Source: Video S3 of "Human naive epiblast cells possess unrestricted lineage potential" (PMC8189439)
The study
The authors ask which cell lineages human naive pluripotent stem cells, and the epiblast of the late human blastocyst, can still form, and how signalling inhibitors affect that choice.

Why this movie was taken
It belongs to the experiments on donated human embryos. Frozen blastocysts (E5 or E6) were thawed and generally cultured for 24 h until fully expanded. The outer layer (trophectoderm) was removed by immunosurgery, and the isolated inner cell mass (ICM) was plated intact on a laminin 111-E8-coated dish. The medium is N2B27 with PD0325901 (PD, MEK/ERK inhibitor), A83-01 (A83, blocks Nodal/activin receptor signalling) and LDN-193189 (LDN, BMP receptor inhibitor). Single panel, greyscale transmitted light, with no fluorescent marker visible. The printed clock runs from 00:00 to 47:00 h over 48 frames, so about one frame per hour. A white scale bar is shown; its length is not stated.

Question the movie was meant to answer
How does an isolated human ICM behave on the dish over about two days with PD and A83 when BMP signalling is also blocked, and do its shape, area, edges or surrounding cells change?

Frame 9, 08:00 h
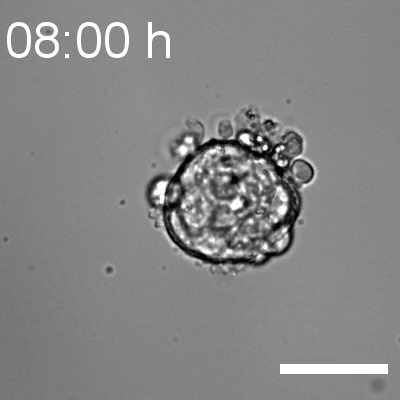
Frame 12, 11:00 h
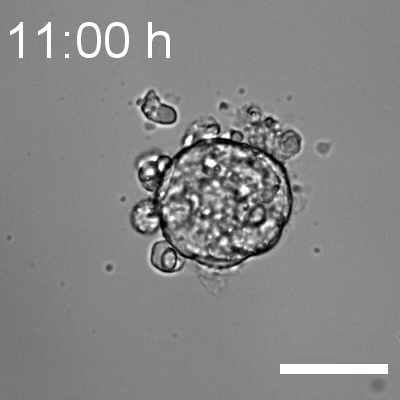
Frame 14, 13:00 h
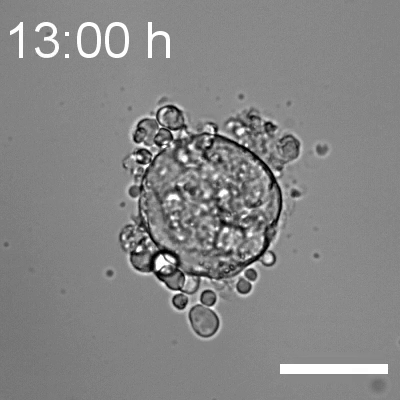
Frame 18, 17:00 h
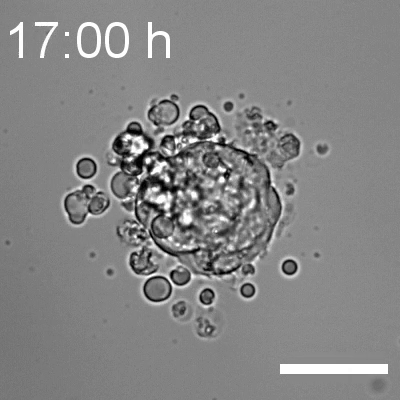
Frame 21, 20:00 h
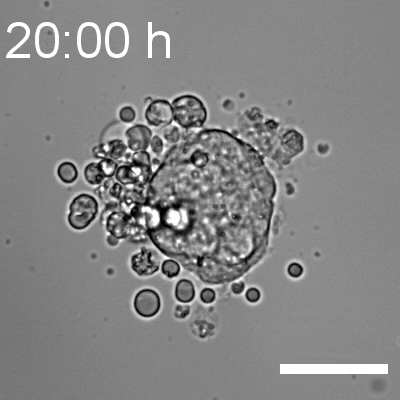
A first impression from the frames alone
The long-lived ring-like body may have entered from the surface around 12:00-16:00. Seen in frames: a small rounded body lies outside or on the upper margin at 12:00, straddles it at 13:00-14:00, and a dark-rimmed body of similar size lies just inside the outline by 16:00-17:00. It stays within the outline to the end of the movie. The notes first pick it up at 17:00 and leave its origin open. Established knowledge: embryonic cells, including mouse blastocyst cells, can engulf dying neighbours. Inference: this could be an engulfment event, with slow or incomplete digestion because the ring stays roughly the same size for about 30 h. Identity across the hourly gaps, especially 14:00-16:00, is not certain, and the body could be riding over or under the ICM.

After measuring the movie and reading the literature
Lasting ring is real; its entry is unproven
In one cultured human inner cell mass a small ring-shaped body can be followed, with gaps, inside the outline for about 30 hours, but the hourly single-plane frames cannot show that it came from outside or was eaten by a cell.

The test this finding needs, depth and membrane imaging every few minutes, cannot be run on a single-plane hourly movie. What follows concerns one ring in one explant.

An isolated human inner cell mass sheds many dead bodies over two days. The first reader suggested that one crossed the upper edge at 12:00-16:00 and became a ring that stays within the outline, perhaps because a living cell ate it.

The ring is real. It can be followed from 16:00 to 47:00, and a blind search ranks it first in 16 of 27 marked frames. It is weak at 22:00-24:00 and 28:00-33:00, and its rim beats the strictest background level in only 14 of 32 frames. One continuous body is therefore likely, not proven. Its rim is 14-16 px across in clean frames, about 7 um if the bar is 50 um as in Figure S7C.

The entry is not shown. At 13:00 and 14:00 there are two bodies at the edge, one outside and one just inside the projected outline. At 15:00, which the first reader did not have, a large dead body lies outside over the same edge and stays there. Inside is only a crescent merged with the edge shadow. The ring appears at 16:00, 24 px below the edge.

Some measurements favour a link. The jump, about 21 px in two hours, fits the ring's later speeds. The 16:00 frame has only one ring candidate, and a random edge point would have one in reach with a chance of 0.07, though the link was picked afterwards and the edge carries many bodies. Brightness does not separate the two bodies either. Against it, patch matching did not choose the ring and the 15:00 frame shows no clean ring. I give the link about 35%.

A link would still not be engulfment. The body may have died at the rim, lie between cells, or ride over the explant, as one bright defocused body appears to do. Whether the ring moves with the tissue could not be tested.

The paper uses this movie only for outgrowth under BMP inhibition, and its figure of this treatment shows two other explants. The other two movies contain no explant. Uptake of dying cells in blastocysts is already documented in fixed mouse embryos, and that paper cites human examples. What is left is a persistent body of unknown depth and origin, of low interest without new imaging.

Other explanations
1. The inner body of frames 14-15 is the ring (about 35%). For: position, possible speed, rim score 176, brightness close to the ring's upper range, chance 0.07 for a single margin point. Against: no clean ring in frame 16, smaller radius, fourth in patch matching. Even if true, it may have died in place at the rim, or lie between cells or over them.
2. Engulfment of an external dead cell (about 8%, a subset of 1). For: blastocyst cells can do this. No cup, membrane, depth or acidity evidence exists here.
3. Body riding over or under the explant. This concerns location and can hold with any origin. For: a bright defocused body appears to pass from the left margin (165,209) in frame 19 to (227,220) in frame 25, probably above (n = 1, identity between frames and the plane are inferred). Against: the ring is often sharp in the tissue's focus. The co-movement test did not work: surrounding texture predicted the step in 2 of 31 intervals, near chance.
4. Vacuole formed inside a cell, or a body that was already inside but out of focus. For: pale, thin-rimmed at first appearance, stable size; a ring-like spot also scores 129 at (209,162) in frame 12, although it is a bright blob in the image. Not excluded (about 15% for both together).
5. Noise: unlikely for the ring in frames 18-20, 22 and 37-48; not excluded for the entry path.

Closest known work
PMC8085119 (opened): in fixed mouse blastocysts 20-26% of TUNEL-positive nuclei were inside neighbouring cells, in both ICM and trophectoderm; about 9.5% were extruded and 27-34% lay between cells without being internalised. It cites phagocytosed material in human blastocysts, particle uptake by human trophectoderm, and time-lapse of mouse epiblast cells engulfing apoptotic bodies. Same: dead neighbours taken up by blastocyst cells. Differs: location proven by membrane stains and TEM, intact mouse embryos. Left as new here, if it were proven: live uptake from the surface by an isolated human ICM, with about 30 h persistence. That is not shown.
Abstract or title only: PMC6695441, non-professional phagocytosis in normal cells; PMC13522565, live zebrafish epithelial clearance; PMC7539487, human embryos expel cells as debris, the opposite direction.

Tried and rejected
Blind ring search: cannot bridge frames 14-17. Ring score alone does not date the ring's appearance: spots in frames 11, 12, 15 and 16 score as high as or higher than the frame 17 ring. Texture matching for co-movement: annulus 2 of 31, disc 6 of 31, about 1 expected by chance; too coarse to decide. Patch matching over frames 14-17: no clear winner for any origin. Appearance comparison: does not separate the frame 15 body from the ring. Chance-coincidence estimate: mildly favours a link, but is for one margin point and post hoc. Free-radius diameter fit: locks onto inner edges in cluttered frames (8-11 px), so constancy of size is only shown in clean frames. Drift and repeats: ruled out.

